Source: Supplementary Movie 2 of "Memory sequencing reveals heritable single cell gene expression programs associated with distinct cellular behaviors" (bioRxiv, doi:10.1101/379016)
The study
The authors ask whether differences in gene expression between single cells of a clonal cancer cell line last through cell divisions, and whether they relate to how cells behave, for example under drug. They combine RNA sequencing of many small clones with imaging of single cells.

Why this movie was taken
It follows human melanoma cells (WM989-A6-G3) before and after a drug is added. Endogenous NGFR, a surface protein, is tagged on one allele with split mNeonGreen2 (green fluorescence reports NGFR level); H2B-iRFP670 marks nuclei. Images were taken in an IncuCyte with a 10X objective every 2 h for 14.8 days; 178 frames fit this. Vemurafenib (500 nM) was added after 5 days 4 h, about frame 63 if no frames are missing, and medium with drug was changed every 3 days. Single panel, titled "Tracked Cell Lineage L = 3 and 5"; the cyan and orange dots appear to be tracking marks. The display colours are not explained; the pale grey-white signal is probably mNeonGreen2 and the faint violet probably nuclei. No clock or scale bar.

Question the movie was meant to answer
How does a cell's NGFR level when vemurafenib is added relate to what that cell and its descendants do afterwards?

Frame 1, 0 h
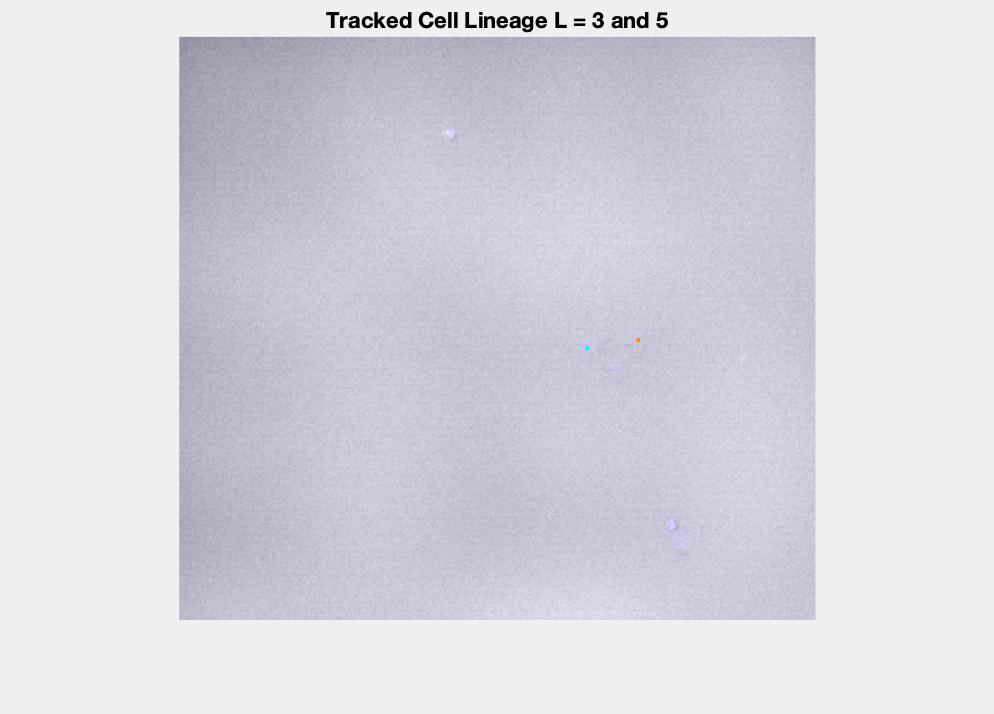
These melanoma cells depend on one overactive growth pathway. WM989 cells are known to carry BRAF V600E, a kinase that keeps signalling through MEK and ERK and so drives division without outside growth cues. Vemurafenib blocks that kinase, and in other work most such cells then stop cycling or die while a rare few survive and eventually regrow. NGFR, a neurotrophin receptor of the neural crest lineage from which melanocytes arise, is often high in dedifferentiated, drug-tolerant melanoma cells. Here mNeonGreen2 reports NGFR from one tagged allele, and H2B-iRFP670 lets each nucleus be followed through its divisions. The experiment can therefore ask whether sister cells and their descendants keep a similar NGFR level, and whether the level at drug addition relates to their later fate.

For now the cells are drug-free and very sparse, with only a handful of faint nuclei visible. The two tracked founders, lineages 3 and 5, lie close together with a third nucleus nearby; they may be recent relatives, but one frame cannot show that. No cell has a clear NGFR signal above the uneven background haze, so NGFR is probably low, or below what this display can detect. Roughly five days of unperturbed growth should follow.

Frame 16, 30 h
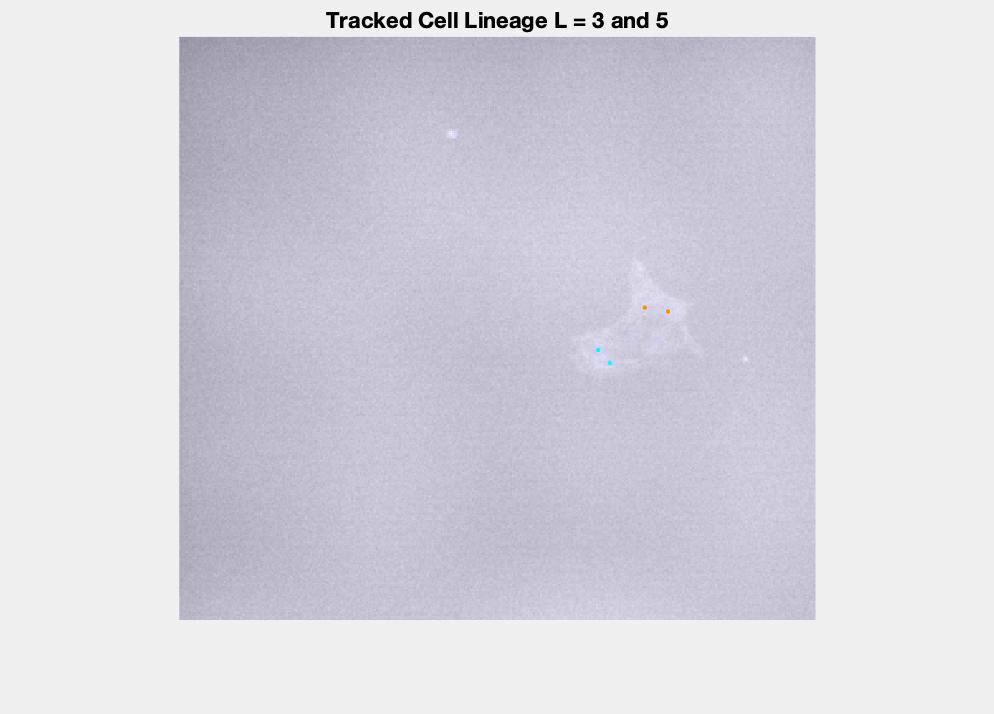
The cluster has divided and is switching NGFR up almost four days before any drug, so this rise does not need BRAF inhibition. The lineage 5 or 3 founder nearer the cluster's outer side divides between 4 and 10 h, the other between 10 and 16 h, and the untracked neighbour appears as a close nuclear pair at 16 h, probably another division. The BRAF-driven cell cycle is evidently running.

mNeonGreen2 becomes detectable around one sister pair by about 16 to 20 h, then spreads across the group and is clearly stronger by 30 h, filling flattened cell bodies and pointed protrusions as a surface receptor should. A climb over many hours fits new synthesis and accumulation of a stable protein. That both tracked lineages rise together suggests an inherited state, if they are related, though contact or shared local signals could also coordinate them. The distant pair has moved to the field edge and is no longer visible, probably having migrated out, so it offers no comparison.

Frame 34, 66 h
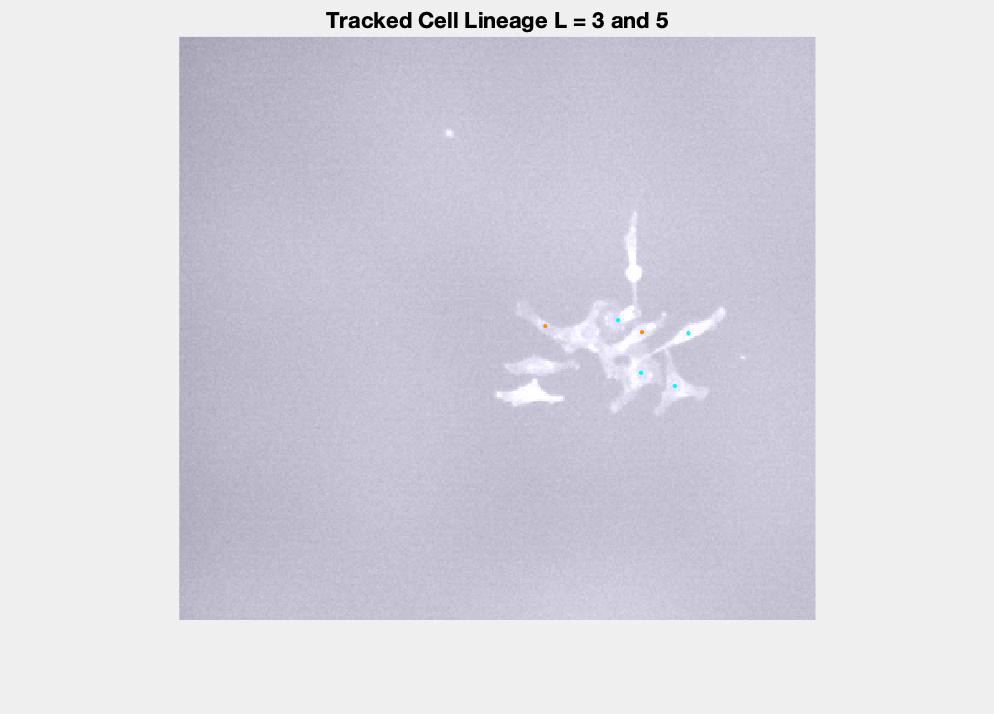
The cluster enters another round of division, and NGFR keeps climbing in its progeny, still more than two days before drug. Both daughters of one tracked lineage divide, appearing as rounded pairs at 42 and 46 h, roughly 34 to 38 h after their mother split. The other lineage follows: a bright ball at 44 h is two daughters at 46 h, and a second cell is a round pair at 52 h, giving four marked cells. High NGFR is therefore compatible with continued cycling here.

mNeonGreen2 looks brightest in rounded or narrow cells partly because they are thicker, but the cluster's total signal about triples between 30 and 66 h against a steady background, more than reshaping could produce. Cell number also rises, so not all of this is NGFR per cell. The signal now differs between neighbours, so shared ancestry does not give identical levels.

Cells also loosen from the compact patch into spindle-shaped, motile individuals. At 60 and 66 h a round body sits on one long spindle; a slow-spreading sister, mitosis or a bulging soma are all possible. The 52 h pair touches a rounded cell of the first lineage in a loose chain that has left its place by 54 h. That first-lineage cell loses its mark then, so it may have detached or died, whereas another unmarked member stays visible.

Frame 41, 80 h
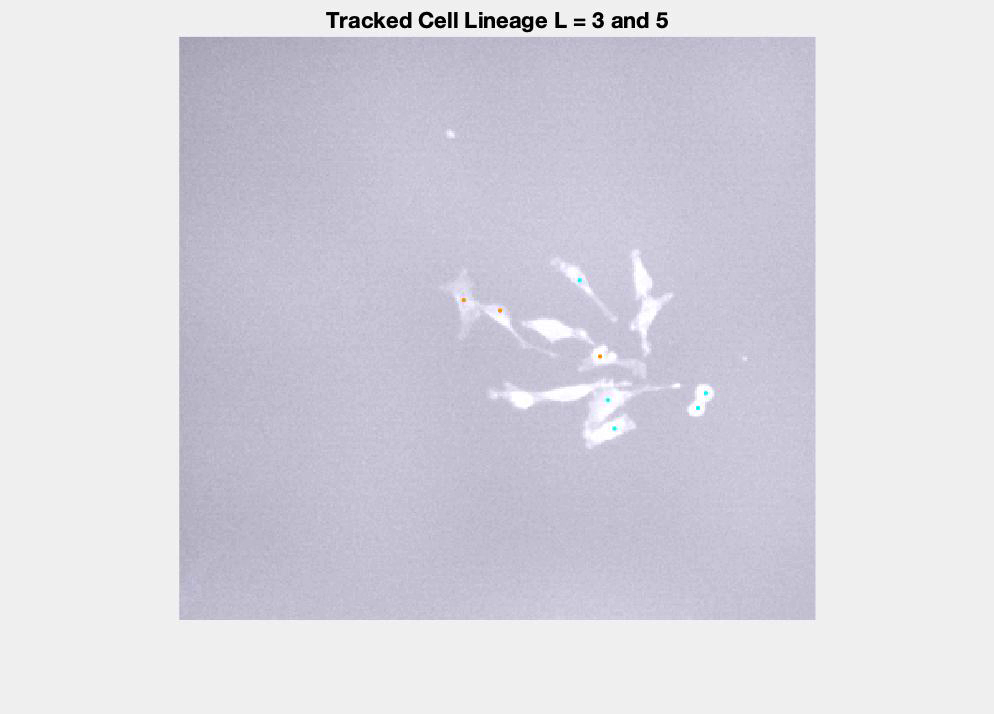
The lineages keep cycling with NGFR on, about 44 h before drug, while one branch settles at a much lower level. The central cell of the smaller tracked lineage is a rounded pair of daughters at 74 h. An outer cell of the other lineage is still spread at 78 h but a touching pair of round, bright daughters at 80 h, caught just after mitosis. Their brightness partly reflects rounding, not a sudden rise in NGFR.

The smaller lineage's outer cell leaves the group by 68 h and stays dim even when compact at 70 h, so thinness alone cannot explain it. It probably carries less NGFR than its relatives; lower synthesis or faster turnover would fit, and lost contact is only a guess.

The round body on the long spindle is still there at 74 h, now with a paler spread cell directly beneath it, and at 76 h a spindle and this second cell sit end to end. Two cells therefore occupy the place, which fits a rounded cell, perhaps a slow-spreading sister, riding on an elongated one; a division near 74 h is also possible. Death is unlikely. One new daughter in the pair looks lobed at 80 h, perhaps blebbing or overlapping a neighbour.

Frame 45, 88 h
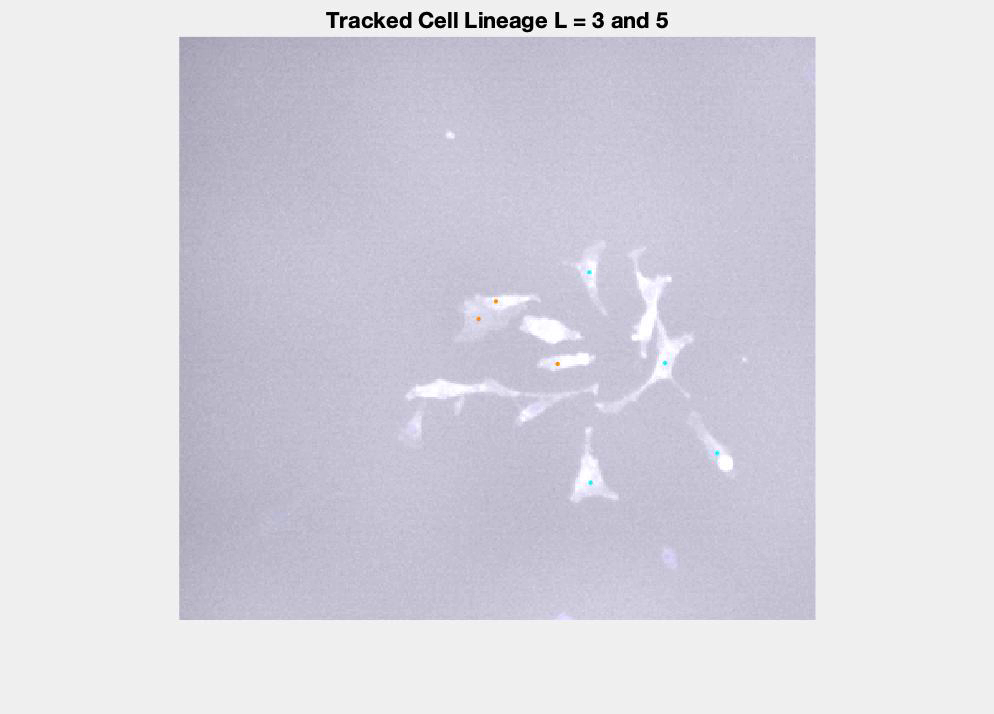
The NGFR-high cells scatter while keeping their signal, and cells of a different state now share their field, about 36 h before drug. Faint H2B-marked nuclei with little or no detectable mNeonGreen2 appear along the lower edge from 82 h and elsewhere by 88 h, probably migrating in. Since they share the medium and imaging, high NGFR is not a culture-wide response, which favours a heritable state or a local cue.

The smaller lineage's dim cell touches or overlaps a bright relative by 86 to 88 h, yet stays dim. This weakens the lost-contact idea, though a few hours may be too short for new protein to accumulate. Paler cells also emerge beside the long untracked cells, after division or simply from beneath them.

The newborn sisters narrow within 2 h, but by 88 h a bright ball sits beside one thin, spread cell and one mark is gone. Delayed spreading or early death of one sister could explain this; the frames do not decide.

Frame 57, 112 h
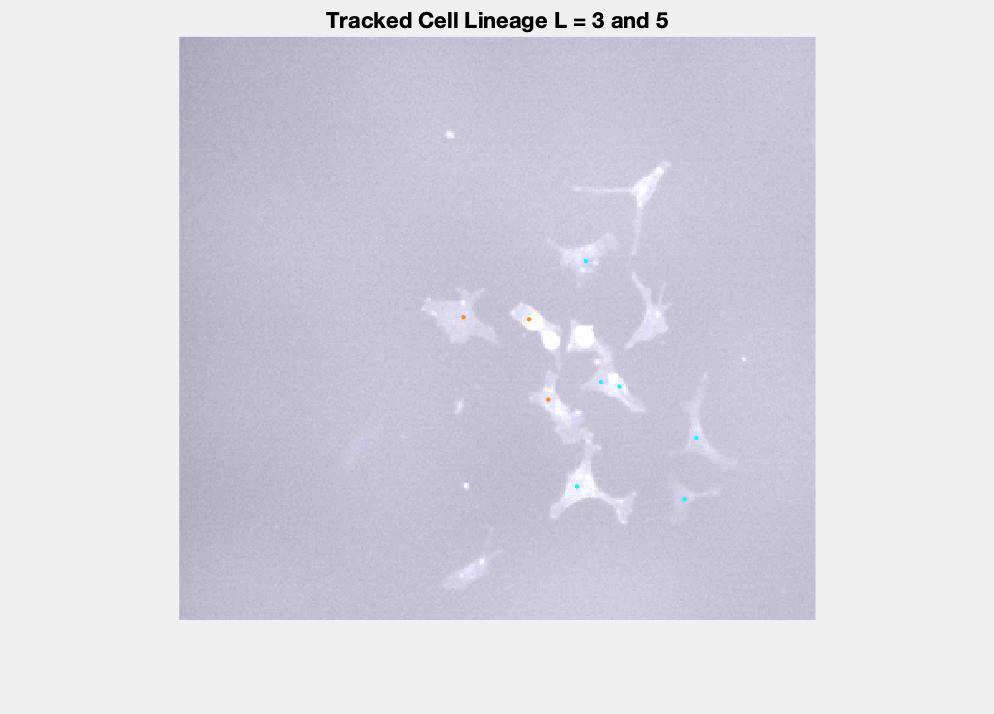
Twelve hours before drug, the larger lineage is still dividing, but NGFR levels are diverging. The bright ball at 88 h was a slow-spreading sister: by 94 h it and its partner are separate, flattened cells, so early death is ruled out. Both stay dimmer than their parent through 112 h. Summed over the whole cell, which thinning should not change, their signals are roughly 0.6 and 0.35 of their mother's before division. The mother's NGFR was apparently shared out, unequally, and not replaced.

In the same lineage, the central cell is a ball at 94 h and two cells at 96 h. One daughter stays round to 108 h and flattens against its sister by 112 h. A three-armed relative keeps strong NGFR, three to six times the total of either pale sister, and shows no division, so kin will meet vemurafenib in different states.

The smaller lineage keeps three marked cells and shows no division since 74 h, a pause already as long as a full earlier cycle. Its bright and pale neighbours appear to exchange brightness by 104 h; reshaping, overlap or a tracking swap could explain this. One untracked NGFR-high cell rounds up at 98 h and touches or overlies the smaller lineage's central cell until about 106 h; another becomes lobed at 106 h and is compact by 112 h. Neither shows clear death.

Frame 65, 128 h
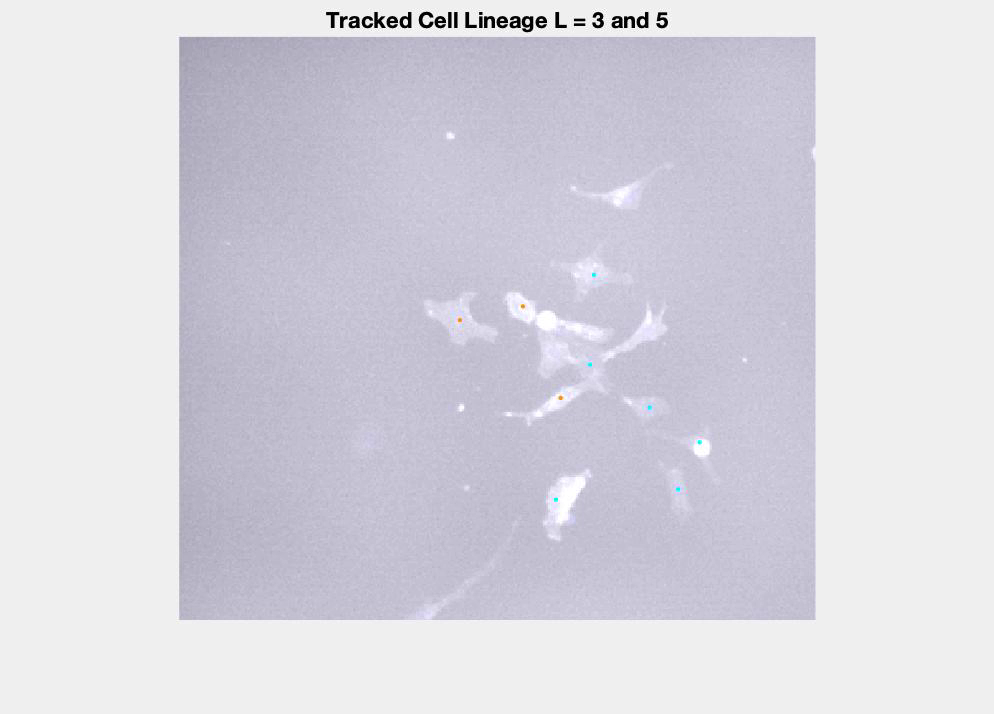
Vemurafenib is due at about 124 h by the frame count, but nothing in these frames marks its arrival: the background, loose debris and cell shapes show no jump. The cells are in unequal states, with no shared response by 128 h. In other work BRAF inhibitors cut ERK signalling within hours, whereas cell-cycle arrest and lasting changes in gene expression take longer. NGFR shows no abrupt rise or loss.

Several changes began before that time. One of the two pale outer sisters balls up by 118 h. From 120 h thin processes extend beside the ball, so it has probably divided and left one daughter slow to spread; a dying cell lying on a neighbour is also possible. The ball is dazzling, yet its summed mNeonGreen2 hardly differs from that of the spread cell before it, although the brightest part is clipped. Rounding has mainly concentrated a small amount of NGFR, and this branch still carries far less than the three-armed relative. That relative starts retracting its arms by 122 h and is compact by 126 h, without visible division.

The central pair separates into two pale, spread cells by 126 h, supporting late flattening of the round daughter. The smaller lineage still shows no division and keeps its contrast: one broad, dim cell and two brighter ones.

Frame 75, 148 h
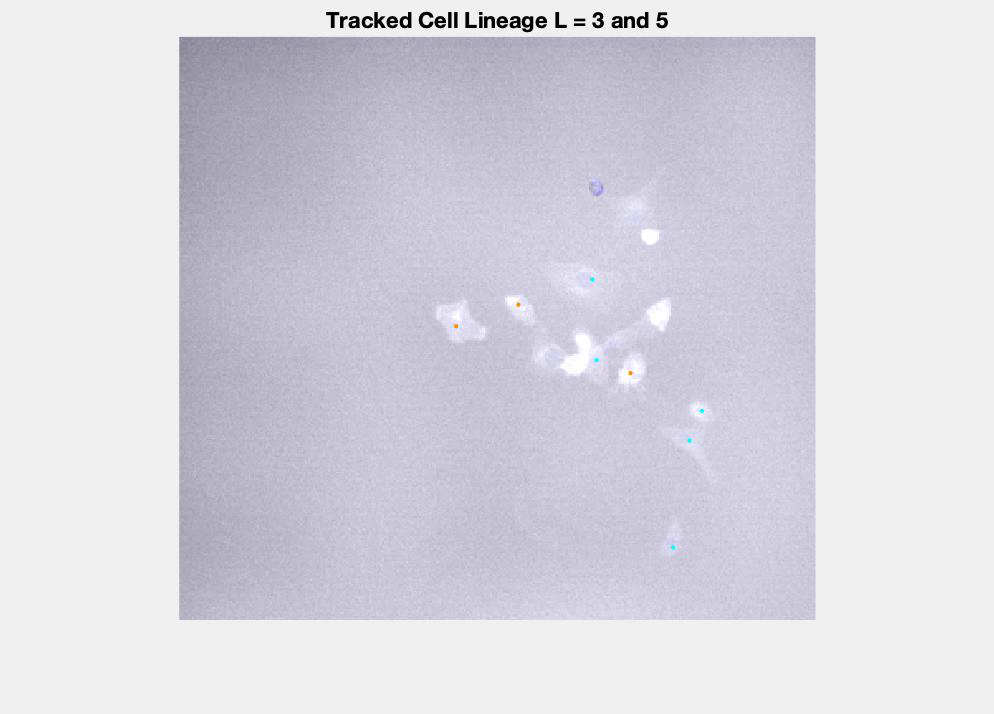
The culture is abruptly disturbed between 146 and 148 h, after a slow interval with no clear tracked division. The fan-shaped, NGFR-high relative, its untracked neighbour near the lower edge and long-fixed debris all vanish within one 2 h step, while several survivors contract. One cell of the smaller lineage goes from elongated to compact with short spikes, probably retraction fibres. Simultaneous losses and altered background shading fit a medium exchange better than gradual drug killing. The 124 h drug time is calculated and left no trace, so vemurafenib may really arrive here; if not, the missing divisions could be early arrest, though 20 h is short for this cell cycle. The smaller lineage has not divided since 74 h, so its pause began before any drug.

The missing relative had respread a broad lamella by 138 h, and a faint trace remains near its site, so it probably detached; high NGFR did not secure adhesion. The ball on the pale outer sister also disappears after almost 30 h without spreading, favouring a loosely attached or dead cell over a slow-spreading daughter. Brighter mNeonGreen2 in contracted cells mainly reflects thickness, while a pale relative stays broadly flattened.

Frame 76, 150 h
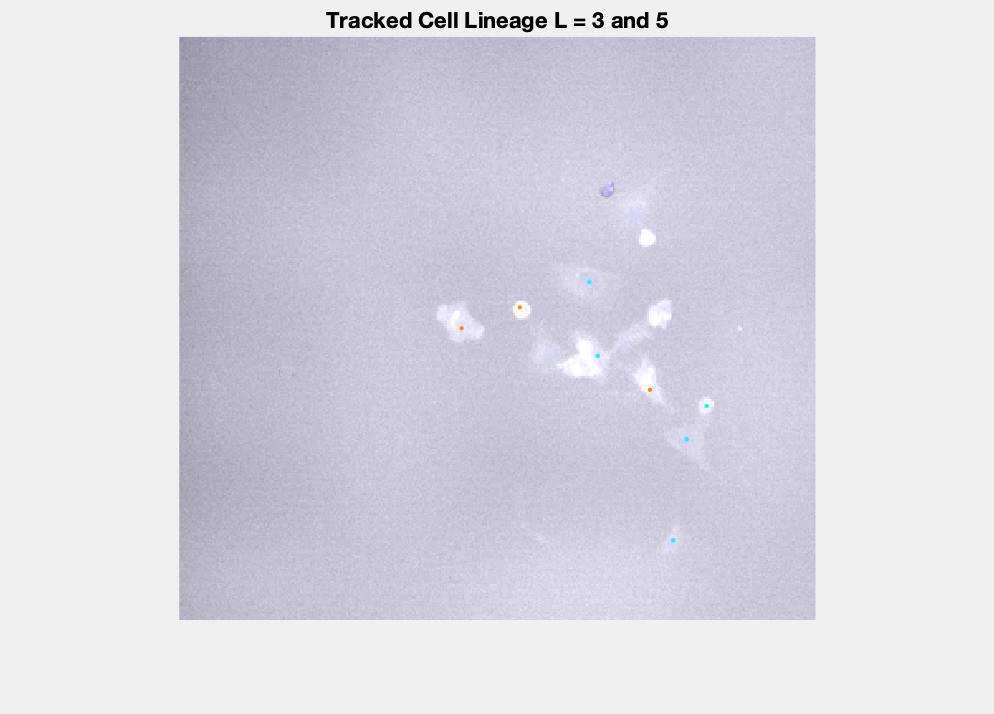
The surviving cells are recovering from the disturbance unevenly. The smaller lineage's spiky, compact cell has already re-extended into a spindle and shifted outward, so its contraction was reversible: its adhesion and cytoskeleton still work. This supports a transient mechanical or medium shock over early death for that cell. The pale outer relative in the other lineage also broadens, while the pale cell above the central group stays flattened.

Another cell of the smaller lineage does the opposite, going from a short wedge to a smooth, isolated sphere within 2 h. Mitotic entry would round a cell this quickly, but so would detachment or early death; two daughters, respreading or loss should decide. A small, bright cell beside the pale outer relative is also spherical, with the same ambiguity. If either divides, the cell cycle had not yet been fully stopped by vemurafenib. Their brighter mNeonGreen2 mainly reflects rounding, so these frames give no evidence of an NGFR change.

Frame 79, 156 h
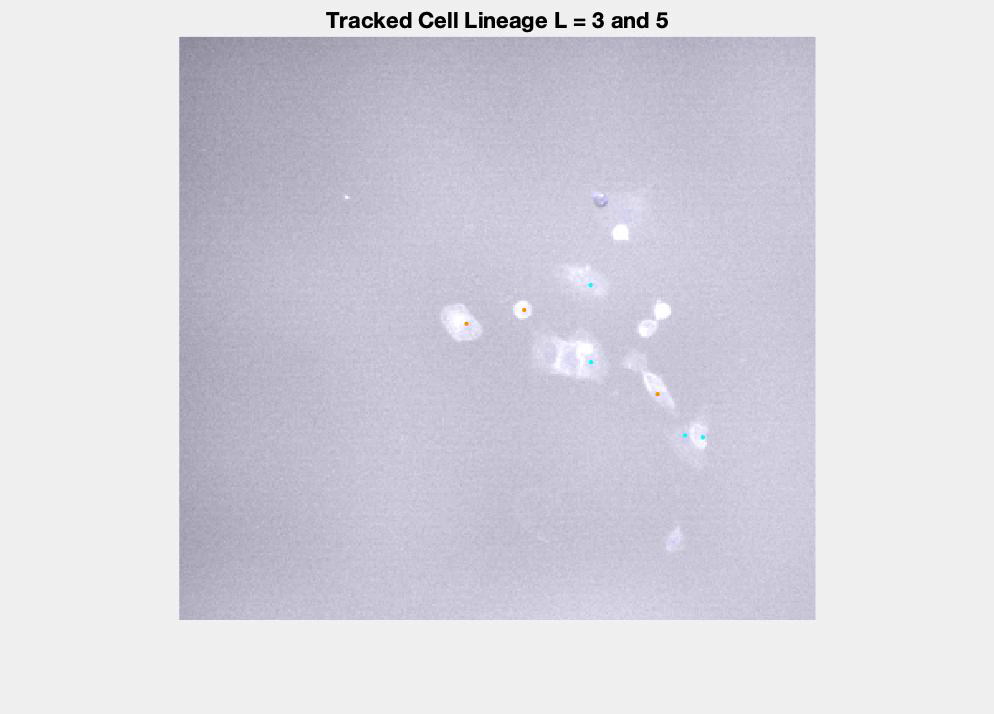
The disturbed cells are mostly readhering, but they are not all recovering and no tracked cell clearly divides. The small sphere beside the pale outer relative touches it by 154 h and is a flattened oval by 156 h, so it was alive and could spread again. The central cells also broaden, and their mNeonGreen2 falls as they thin, with nuclei now showing as paler ovals. That signal drop is no evidence of NGFR loss.

The smaller lineage's sphere stays smooth, bright and in place for all 6 h, well beyond a typical mitosis of about an hour. Normal division is now unlikely; lost spreading, early death or a stalled mitosis remain possible. Its lobed relative smooths into a compact oval, while the spindle keeps its shape. In the untracked pair, an elongated cell contracts into a small sphere between 150 and 154 h beside a rounded neighbour, which looks more like retraction than division.

The lowest tracked cell loses its mark at 156 h but remains visible, so tracking ended without death.

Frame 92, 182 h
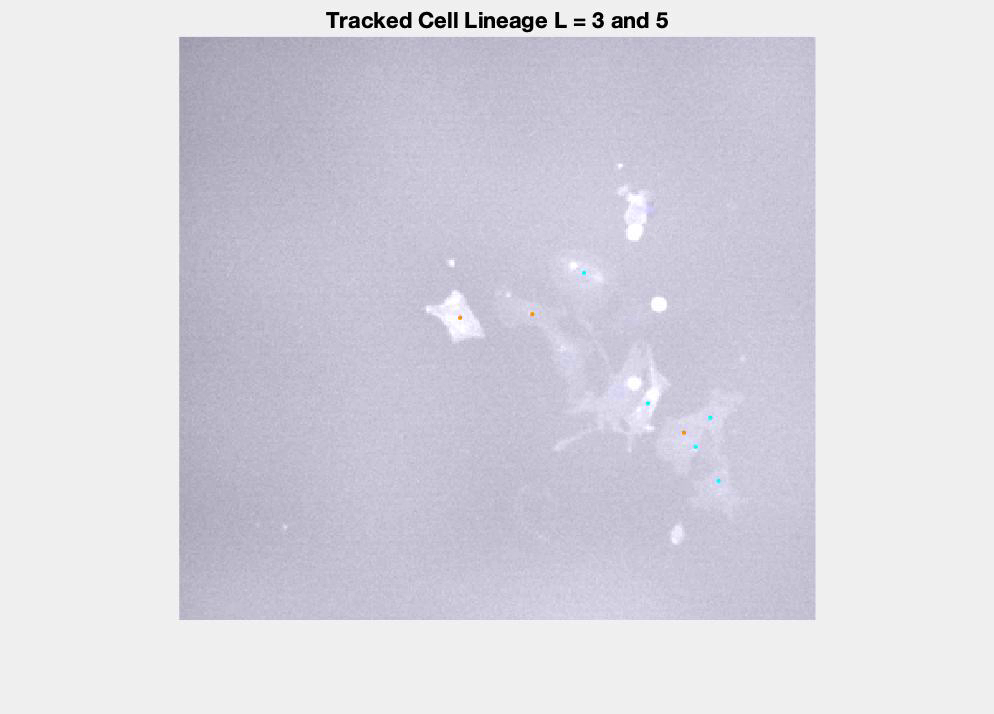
The drug has not fully stopped the cell cycle: one cell in the larger lineage divides about 50 h after the calculated vemurafenib addition, or about 26 h if drug arrived with the 148 h disturbance. In the outer group, a spread cell becomes a bright ball anchored by retraction fibres at 174 h, and two elongated daughters lie apart by 176 h, then flatten by 182 h. It may have already committed to division or kept some ERK signalling.

The smaller lineage's sphere has respread into a spindle by 158 h, so it was alive and neither dying nor stalled in mitosis. It thins into a pale cell, while its angular relative keeps strong mNeonGreen2, probably reflecting both thickness and more NGFR.

The central cells flatten and extend long branched processes, and the tracked one among them narrows sharply by 182 h. One member of the untracked pair respreads, but its neighbour stays spherical, probably dead or detached. The pale uppermost cell abruptly balls up at 180 h, next to a sphere that was already there, and is lobed at 182 h; blebbing death, retraction and division are all possible.

